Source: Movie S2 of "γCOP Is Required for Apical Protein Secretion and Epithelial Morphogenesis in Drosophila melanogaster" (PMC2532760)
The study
The authors make mutations in the Drosophila gene γCOP, which encodes a subunit of the COPI coat of small transport vesicles, and examine embryos lacking the zygotic gene. One focus is the tracheal system, a network of epithelial tubes that forms without cell division, through cell shape changes and rearrangements.

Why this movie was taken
It is one of a set of live recordings comparing γCOP10 (null) homozygous embryos with and without added transgenes. This embryo is homozygous for γCOP10 and carries the genomic γCOP construct Ω35-i17. Tracheal cells express αCatenin-GFP (btl-Gal4 UAS-αCat-GFP), shown in grey. Single panel; anterior left, dorsal up. Living, dechorionated embryo in oil; confocal stacks with 1 µm section spacing, projected to flat images, one every 2 min. The file has 141 frames, about 4 h 40 min if each frame is one time point. No clock or scale bar is printed. Tracheal parts named in the paper include the dorsal trunk and dorsal branches.

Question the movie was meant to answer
How does the tracheal system develop in a γCOP10 embryo carrying this transgene, and how does the dorsal side of the embryo develop?

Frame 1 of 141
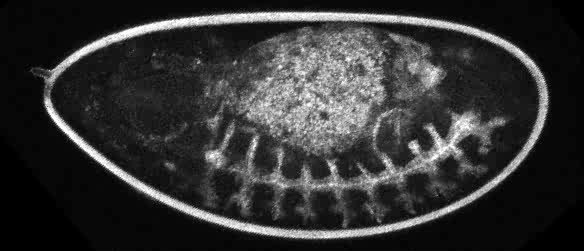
The tracheal system of this embryo has already left its placode stage. Each segment's tracheal cells, which stopped dividing before branching, have sent out buds, and their dorsal trunk pieces now form a nearly continuous tube along the flank, marked by αCatenin-GFP at adherens junctions and in the cell bodies. Dorsal branches rise from it and other branches extend ventrally. In wild type, FGF (Branchless) draws tip cells dorsally, stalk cells intercalate behind them so that branches lengthen and thin, and fusion cells join left and right partners at the midline, while the two epidermal flanks close over the amnioserosa.

Branch progress is uneven here: most dorsal branches are short, but one in the posterior half already arcs far dorsally as a thin thread. Whether that is advanced intercalation, pulling, or another structure in projection is unclear.

The large granular mass is probably autofluorescent yolk within the forming midgut. It bulges dorsally, and the germband seems retracted, suggesting roughly stage 14, with closure probably unfinished, although the epidermis is unlabelled.

COPI vesicles retrieve proteins from Golgi to ER and so sustain secretion. The experiment asks whether Ω35-i17 supplies enough γCOP function for tubes and dorsal epidermis to develop, with maternal product perhaps covering earlier stages.

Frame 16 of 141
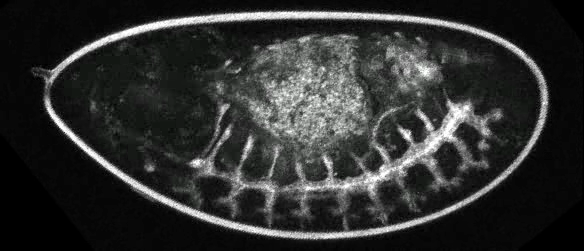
Over about 30 minutes the tracheal epithelium keeps lengthening and consolidating, so morphogenesis is proceeding in this embryo. The two most anterior dorsal branches stretch farthest, becoming thin stalks with thicker ends, while middle and posterior branches extend less and keep broad tips. Stalk cells are probably being pulled by migrating tip cells and beginning to intercalate, with no division needed. The dorsal trunk's αCatenin-GFP grows stronger and more continuous, especially posteriorly, which fits reporter build-up and junction consolidation; no lumen can be resolved.

One correction: the long thread I took for an advanced dorsal branch is probably not tracheal. Its lower end slides away from that branch, which stays short, and it bends independently beside the gut, so a Malpighian tubule or the hindgut edge is likelier.

The yolk-filled midgut draws down from the dorsal surface, consistent with ongoing closure. Small elongated spots now line that surface; they may be contralateral branch tips, amnioserosa or hemocytes.

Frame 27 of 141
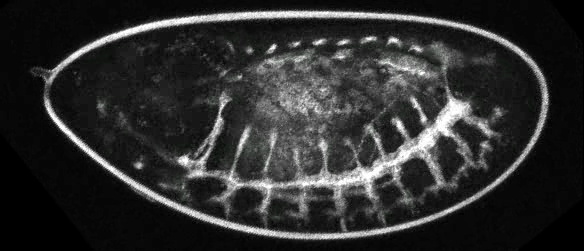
The dorsal branches on both flanks are advancing, and their stalks are thinning as they lengthen. Near-side middle and posterior branches now show slender stalks below compact, bright tips, which fits tip cells pulling while stalk cells intercalate. This is gradual, and those tips remain well short of the dorsal surface. The most posterior strand is far ahead of them: it rises from the end of the near trunk, meets a matching point from the contralateral trunk at about 42-50 minutes, and is a continuous left-right bridge by the end of the interval. It is probably the last dorsal branch pair, where the flanks lie close together.

The dorsal spots I left open are most likely contralateral branch tips: they have become a regular row of about eight, spaced much like the near-side branches, and amnioserosa or hemocytes would hardly be so segmental. Their rise into view fits the far flank moving toward the midline, though slight rolling could contribute.

The yolk signal fades and a dark gap opens beneath the spots, probably as the midgut sinks and tissue covers it during closure. The curved thread straightens and shifts across neighbouring branches, again arguing against a tracheal origin. So far, neither dorsal migration nor branch thinning has stalled with the transgene present.

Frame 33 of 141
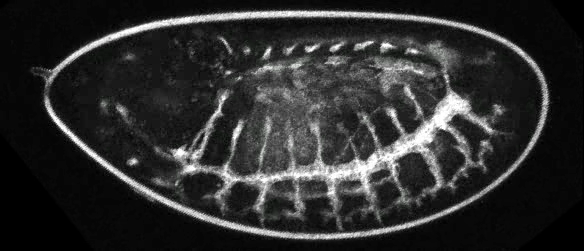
The two flanks keep converging while the dorsal branches go on elongating. The near-side dorsal trunk shifts dorsally, carrying its branches with it, but most tips advance farther than the trunk, so the stalks themselves lengthen and thin behind compact tips. This is steady over about 12 minutes and fits tip-cell pulling with continuing stalk intercalation.

The contralateral tips move the opposite way, toward the near flank, and several now show short stalks. Simple rolling would shift both sides in the same direction, so this convergence strengthens the case for dorsal closure drawing the flanks together, although the unlabelled epidermis cannot confirm it. The two rows have not met.

The midgut's granular signal dims and becomes banded, probably as its yolk sinks or is covered. The beaded thread slides anteriorly across stationary branch bases and resolves into two strands, perhaps the walls of a Malpighian tubule. One mid-body branch has a dim tip and may lag or lie deeper.

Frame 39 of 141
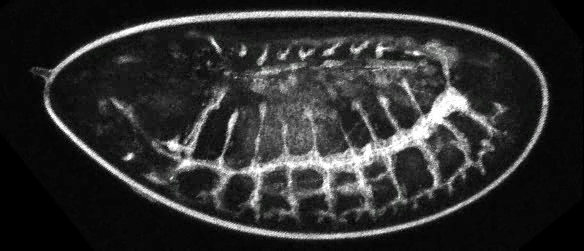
Much of the near-side advance now comes from movement of the whole flank. The dorsal trunk shifts dorsally at a steady rate over about 12 minutes and carries its branches and ventral connections with it. Most dorsal branches lengthen only slightly on top of this, so closure probably now moves the tips as much as their own migration does. Slight rolling may add to this, since the ventral branches rise too, but the contralateral branches do not retreat. They extend toward the near flank, so the two rows draw closer without meeting.

Several contralateral tips now look hooked or forked. In wild type, the fusion and terminal cells at a tip take different directions, which could explain this shape, though overlap in projection could too.

The mid-body branch I thought might be lagging keeps a continuous, very thin stalk with a faint tip, so it is probably extended but deep or dim rather than broken. The sliding thread has nearly faded. The bright line above the gut straightens, perhaps at the narrowing amnioserosa, though it is unlabelled.

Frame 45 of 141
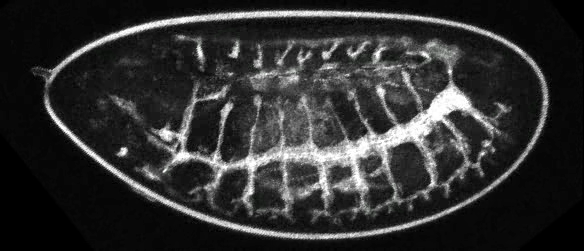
The most anterior near-side branch resolves into two: over about 12 minutes its paired strands, previously running together, separate at their upper ends. One arm continues straight dorsally while the other bends posteriorly, and the elbow sharpens steadily. In wild type, the first tracheal segment makes both a dorsal branch and a cerebral branch, so this is probably their divergence as tip cells follow different cues. Tissue movement at the head-trunk boundary could also be spreading them. The most anterior contralateral branch also shows a headward arm, but this leaves the stalk at its lateral base rather than near the midline. It is therefore probably a different anterior branch and not the mirror image of the bent arm, so it cannot tell us whether the bend is normal for this segment.

Elsewhere, convergence continues. The trunk and its branches rise a little more, several contralateral stalks lengthen, and the gap between the rows narrows without new contact. The anterior contralateral branches also shift headward more than those behind, so local tissue movement is probably added to the dorsal advance. The thin mid-body branch now has a clearer tip on an intact stalk, supporting my view that it was dim or deep, not broken.

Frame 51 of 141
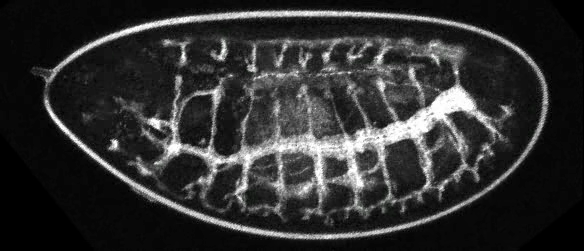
The bent arm of the first-segment branch pair now runs into the second dorsal branch on the same side. Around the middle of this interval the second branch's club-shaped tip reaches the underside of the arm at its bend, not its end: the arm's own tip continues dorsally and posteriorly past this point. The two stay aligned as one arch while the stalk below the club thins. This could be a crossing in projection or a side-to-side contact, perhaps with some adhesion, but it is not an end-to-end meeting of two tips, and a shared lumen cannot be seen. Meanwhile the split between arm and straight strand unzips toward the trunk, and the straight strand shifts headward. This supports two distinct branches, probably dorsal and cerebral, though tissue pull could help part them.

The trunk and middle and posterior branches rise further, and the posterior tips approach the bright line, which becomes thinner and straighter. The contralateral tips advance little, so closure or slight rolling of the near flank contributes most now. One contralateral branch hooks more sharply headward. Apart from the most posterior bridge, the two rows have not yet touched.

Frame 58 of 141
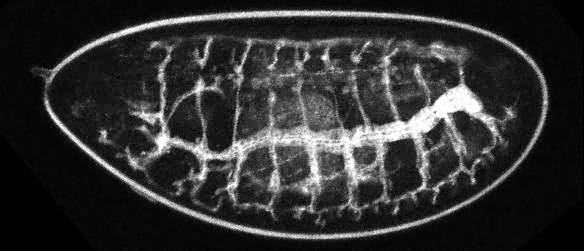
The two rows of dorsal branches are now making contact across the dorsal midline, joining the posterior bridge that formed earlier. The straight first-segment strand reaches its contralateral partner within the first few minutes, and the third branch and one in the posterior half follow. Each becomes a continuous left-right strand, with bright knots near the anterior joins. These knots are probably fusion cells building αCatenin-rich junctions, though luminal continuity cannot be seen. In wild type the cerebral branches fuse at the midline, so this first strand is probably cerebral. Several middle branches have not yet met, and the very thin mid-body branch still ends in a faint tip well short of its partner.

The bent arm now extends past the second branch as a posterior hook, while the second branch's tip pokes dorsally through the meeting point and leans headward. A crossing or sliding contact is therefore more likely than adhesion.

The borders of the dorsal gap have run together at the bright dorsal line, which fades and breaks up, mostly anteriorly, consistent with closure finishing there first. In wild type, branch tips stay fixed to the dorsal epidermal margin and closure carries them to the midline (PMC5117212), which fits this timing. In the mid-body trunk, parallel lines resolve more clearly, probably apical junctions along a lumen.

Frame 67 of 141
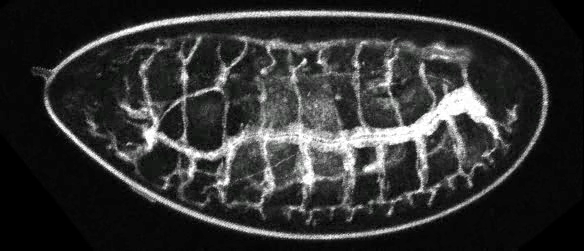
The bent first-segment arm has clearly crossed the second branch and reached the third on its own side. A short process at its tip closes the gap to the third branch's bright knot about two-thirds of the way through. The third stalk then lies against the arm and appears kinked where they meet. This could be adhesion, probably through αCatenin-rich junctions, or another crossing, and a fused lumen is not shown.

The second branch joins its contralateral partner within the first few minutes, and another mid-body pair and a posterior pair also become continuous strands. At least two middle pairs remain apart. In one, the very thin mid-body branch loses the visible link between its stalk and its faint tip. The tip stays behind well short of the midline, while the stalk fades from the top down along the gut edge. The over-thinned branch has probably broken or lost its tip, although dimming beside the gut could mimic this. Joining is thus staggered and, at this branch, may be failing.

The mid-body trunk has almost stopped rising, while the anterior trunk and branches keep sliding headward, perhaps pulled by head involution. The dorsal line keeps fading, as expected if closure is nearly finished.

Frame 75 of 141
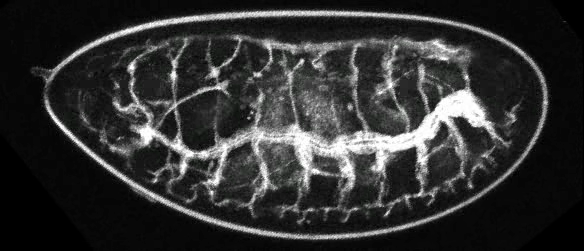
The anterior dorsal tissue keeps shearing headward, and it pulls the upper ends of the first three dorsal branches with it. Their knots move toward the head several times farther than the mid-body trunk, and more than their own bases, so the stalks lean. This fits continuing head involution.

The shear also tests the same-side contact. The third branch's knot slides away from the bent arm, whose tip stays nearly in place and now shows a small fork. The contact was therefore probably a crossing or a temporary grip, not stable adhesion. The lower third stalk fades below the arm, and the fourth stalk also looks interrupted. Over-thinning, breakage or loss of the focal range could each explain this.

Posterior left-right strands stay continuous. The thin mid-body branch does not recover: its stalk becomes hard to separate from the gut edge, its faint detached tip dims in place, and its contralateral partner remains a free hook. Internal strands between the ventral connectives change shape, possibly visceral branches carried by gut movement. The trunk's paired lines have drawn apart by roughly a third since the first midline contacts, consistent with a lumen that is opening wider.

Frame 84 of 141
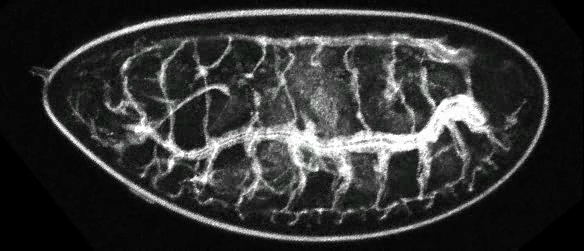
The third dorsal branch turns out to be intact. Its stalk reappears first near the trunk, then extends through the crossing, and by about two-thirds of the interval it is continuous up to its knot. The fading I noted earlier was therefore more likely thinness or depth than breakage. This stalk also slides headward past the bent arm, whose tip stays nearly in place and loses its fork to become a smooth hook. That strengthens the crossing interpretation over stable fusion. The fourth branch still has a gap below its knot, and one middle branch still ends in a short free hook, so completeness varies between segments.

The anterior trunk and branch bases now move headward almost as much as the knots, suggesting the whole region is being drawn forward, probably with head involution. In mid-body, strands below the trunk rearrange into a loop, perhaps visceral branches moved by midgut shaping. The dorsal dip flattens without an obvious opening, consistent with closure, though the epidermis remains unlabelled.

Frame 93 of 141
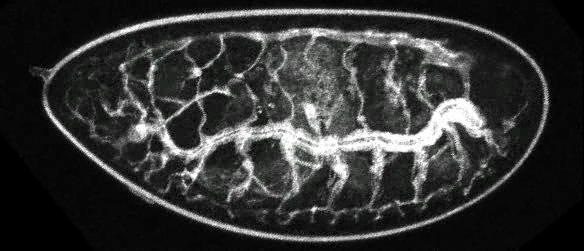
The fourth dorsal branch is resolving into a thin, mostly continuous stalk. It begins as a beaded column with a gap below the knot. Early in the interval its lower part joins up, then it smooths and nearly reaches the knot, with only faint signal bridging the rest. The earlier gap was therefore probably partly thinness or depth, though this join is unproven. Small bright particles separate from the stalk on its posterior side; they could be debris taken up by hemocytes or gut autofluorescence.

Behind the fifth branch, a cone on the trunk condenses into a bright oval body on a thin neck. It lies below the middle hook, which fades and still joins nothing, so it may be a retracted or stalled dorsal branch stump; a visceral branch carried by the gut is also possible.

Anterior tissue still drifts headward. The third stalk now bends where it crosses the bent arm and bows below it, so drag at the crossing or slack is likely. The trunk's paired lines persist, so tube maintenance continues with the transgene present.

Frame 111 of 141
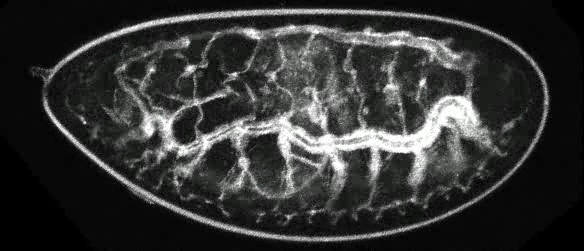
The trachea has shifted from joining branches to widening and shaping tubes. Over about 36 minutes the near trunk's paired αCatenin-GFP lines move apart by roughly 15-25%, with a deeper dark gap between them, so its lumen is probably still expanding. The trunk's front end folds into a rounded arch, probably through anterior tissue rearrangement or tube elongation. The contralateral trunk shows similar lines along the dorsal edge, suggesting a lumen on both sides.

The fourth branch's apparent join does not stay visible: by about halfway its upper stalk is a short rod separated from the knot. A near-side posterior branch in front of the most posterior bridge changes likewise. Its link to the contralateral trunk fades, leaving a bright knob below a short contralateral stub. Over-thinning, detachment or depth could explain both. The oval body on the trunk frays into several fine strands, making a bundle of visceral branches likelier than the retracted dorsal stump I suggested.

Late on, the anterior branches blur first, then at about 218 minutes nearly the whole network blurs for one or two time points while the egg envelope stays sharp. This probably reflects early muscle contractions moving the embryo within its envelope during stack acquisition, expected around stage 16 in wild type. The third stalk stays continuous across the bent arm, and the dorsal side shows no obvious opening.

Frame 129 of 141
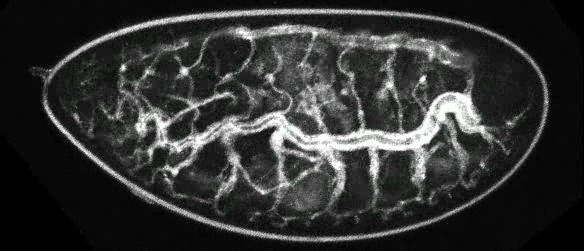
The tracheal system is now refining tubes, not making new connections. Over about 36 minutes, the near trunk's paired αCatenin-GFP lines become separable farther back, into the posterior arch, with a dark gap between them. Where they were already clear, their spacing grows only slightly, so most mid-body widening seems to be over. In wild type, trunk diameter expands from stage 14 and nearly finishes within about 3.5 hours, and γCOP mutants start narrower and expand more slowly, with inefficient luminal secretion (PMC2276865). This is the kind of step the transgene would need to sustain.

The dorsal branches grow more sinuous: the fifth stalk bows into an S, and the third stays wavy below the bent arm. Tube elongation or slack from tissue shortening could explain this. The fourth knot's lower process bends anteriorly, and a faint arc runs from the upper stalk toward the knot. The earlier gap was therefore probably partly a looped or deep segment, though continuity is unproven.

Brief, local blurs of the trunk come and go, again suggesting muscle twitches, and the trunk's front arch is briefly smeared and then recovers within minutes. Visceral strands become V-shaped beside the bulging gut. No dorsal opening appears.

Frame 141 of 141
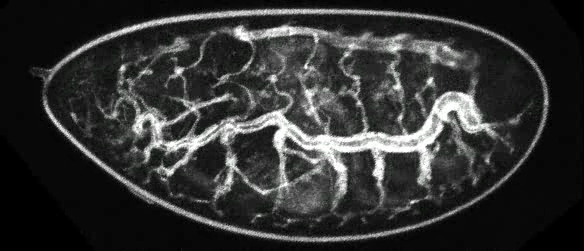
The tracheal tubes hold their form while some dorsal branches go slack, and no new left-right joins appear. Over about 24 minutes the near trunk keeps paired αCatenin-GFP lines into its posterior arch, and their spacing hardly changes, so expansion has probably reached a plateau and the lumen is being maintained. The fourth stalk now traces a thin, nearly unbroken arc up to its knot, so it is probably connected and merely looped. One posterior branch still ends in a bright knob with only a faint gap-filling signal above it. Posterior dorsal branches become more zigzag, most clearly late on, and the third branch's knot drifts slightly headward. Continued tube elongation or shortening of surrounding tissue could produce this.

Blurs strike the posterior ventral branches, then the dorsal branches, then the anterior trunk, each recovering within minutes, which again fits muscle twitches.

With Ω35-i17, this γCOP10 embryo thus forms connected, tube-like trachea without an obvious dorsal opening, apart from the thin mid-body branch and the posterior knob. The companion γCOP10 embryo without a transgene instead ends its recording with broken branches, a gapped trunk and an open dorsal side. That contrast supports rescue, though it compares single embryos and both start with maternal γCOP.

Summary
Tracheal cells build a tube network without division: tip cells migrate, stalk cells intercalate, and fusion cells join branches. At 0 min the dorsal trunk was nearly continuous, with short dorsal branches. A most posterior strand bridged the two sides first, at about 42-50 min. By about 76 min the other branches had long, thin stalks, and the two rows were approaching as the flanks converged, probably through dorsal closure carrying both trunk and tips. The rows began to touch at about 104 min, anteriorly first, and more pairs joined by 132 min. One very thin mid-body branch lost its tip and did not visibly join. The midgut yolk sank from the dorsal surface and the borders of the dorsal gap ran together as the bright dorsal line faded, consistent with closure finishing. From about 132 to 184 min, anterior tissue moved headward, probably with head involution, and dragged branches with it. The trunk's paired αCatenin-GFP lines, probably junctions flanking a lumen, moved apart by more than half between about 114 and 216 min, then stayed nearly constant to 280 min. Late on, the dorsal branches became sinuous, and brief blurs suggested muscle twitches. COPI supports luminal secretion and tube widening in trachea (PMC2276865), but secretion was not imaged here.

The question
The movie answers most of it. In this γCOP10 embryo with Ω35-i17, the trachea branches, extends, joins across the midline and keeps a continuous, widening trunk. Frame 39 shows extended branches and convergence, frame 58 several left-right contacts, and frames 93 and 141 a connected, persisting network. The dorsal side appears to close: the yolk sinks, both rows meet, and no opening is obvious by frame 141. Over the same recording length, the γCOP10 embryo without transgene (Movie S1) keeps a gapped trunk, loses branch connections and leaves middle rows far apart across an open dorsal side. With γCOP restored only in trachea (Movie S3) the trunk is continuous but the dorsal side stays open. Together these suggest that the genomic construct supplies γCOP function in both trachea and epidermis. Limits remain: each condition is one embryo, maternal γCOP is present in all, the epidermis is unlabelled, luminal continuity is not shown, and a middle and a posterior connection are doubtful here.

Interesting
1. A bent anterior branch crosses its neighbours and ends as a blind hook (frames 58–141). Similar first-segment arms appear in the companion embryos, including the one with γCOP restored in trachea, so it is more likely a segment-specific branch, perhaps the first dorsal branch, than a misrouted one. I am confident of the crossing, less of the identity. Compare wild-type siblings in three dimensions, and mark fusion and terminal cells.

2. Dorsal branches become wavy after joining, and the trunk gains bends (frames 93–141). Tubes may outgrow the shortening tissue, or residual secretory defects may disturb length control. Weakened attachment to the epidermis also makes trunks wavy in other work (PMC13260368). The waviness is clear; its cause is uncertain. Measure path length against tissue length in wild type and rescue, and stain chitin, Serpentine and Vermiform.

3. Joining is staggered and incomplete. The posterior bridge comes first, then anterior and some posterior pairs, while one thin mid-body branch loses its tip (frames 58–76) and one posterior branch ends in a knob (frames 105–141). In controls of another study only 1 of 59 dorsal branch pairs failed to make contact (PMC5117212), so this may be incomplete rescue of branch integrity, or branches lost in depth. I am moderately sure, because projection can hide thin links. Image several rescued and wild-type embryos dorsally with epidermal, fusion-cell and lumen markers, and score every pair.

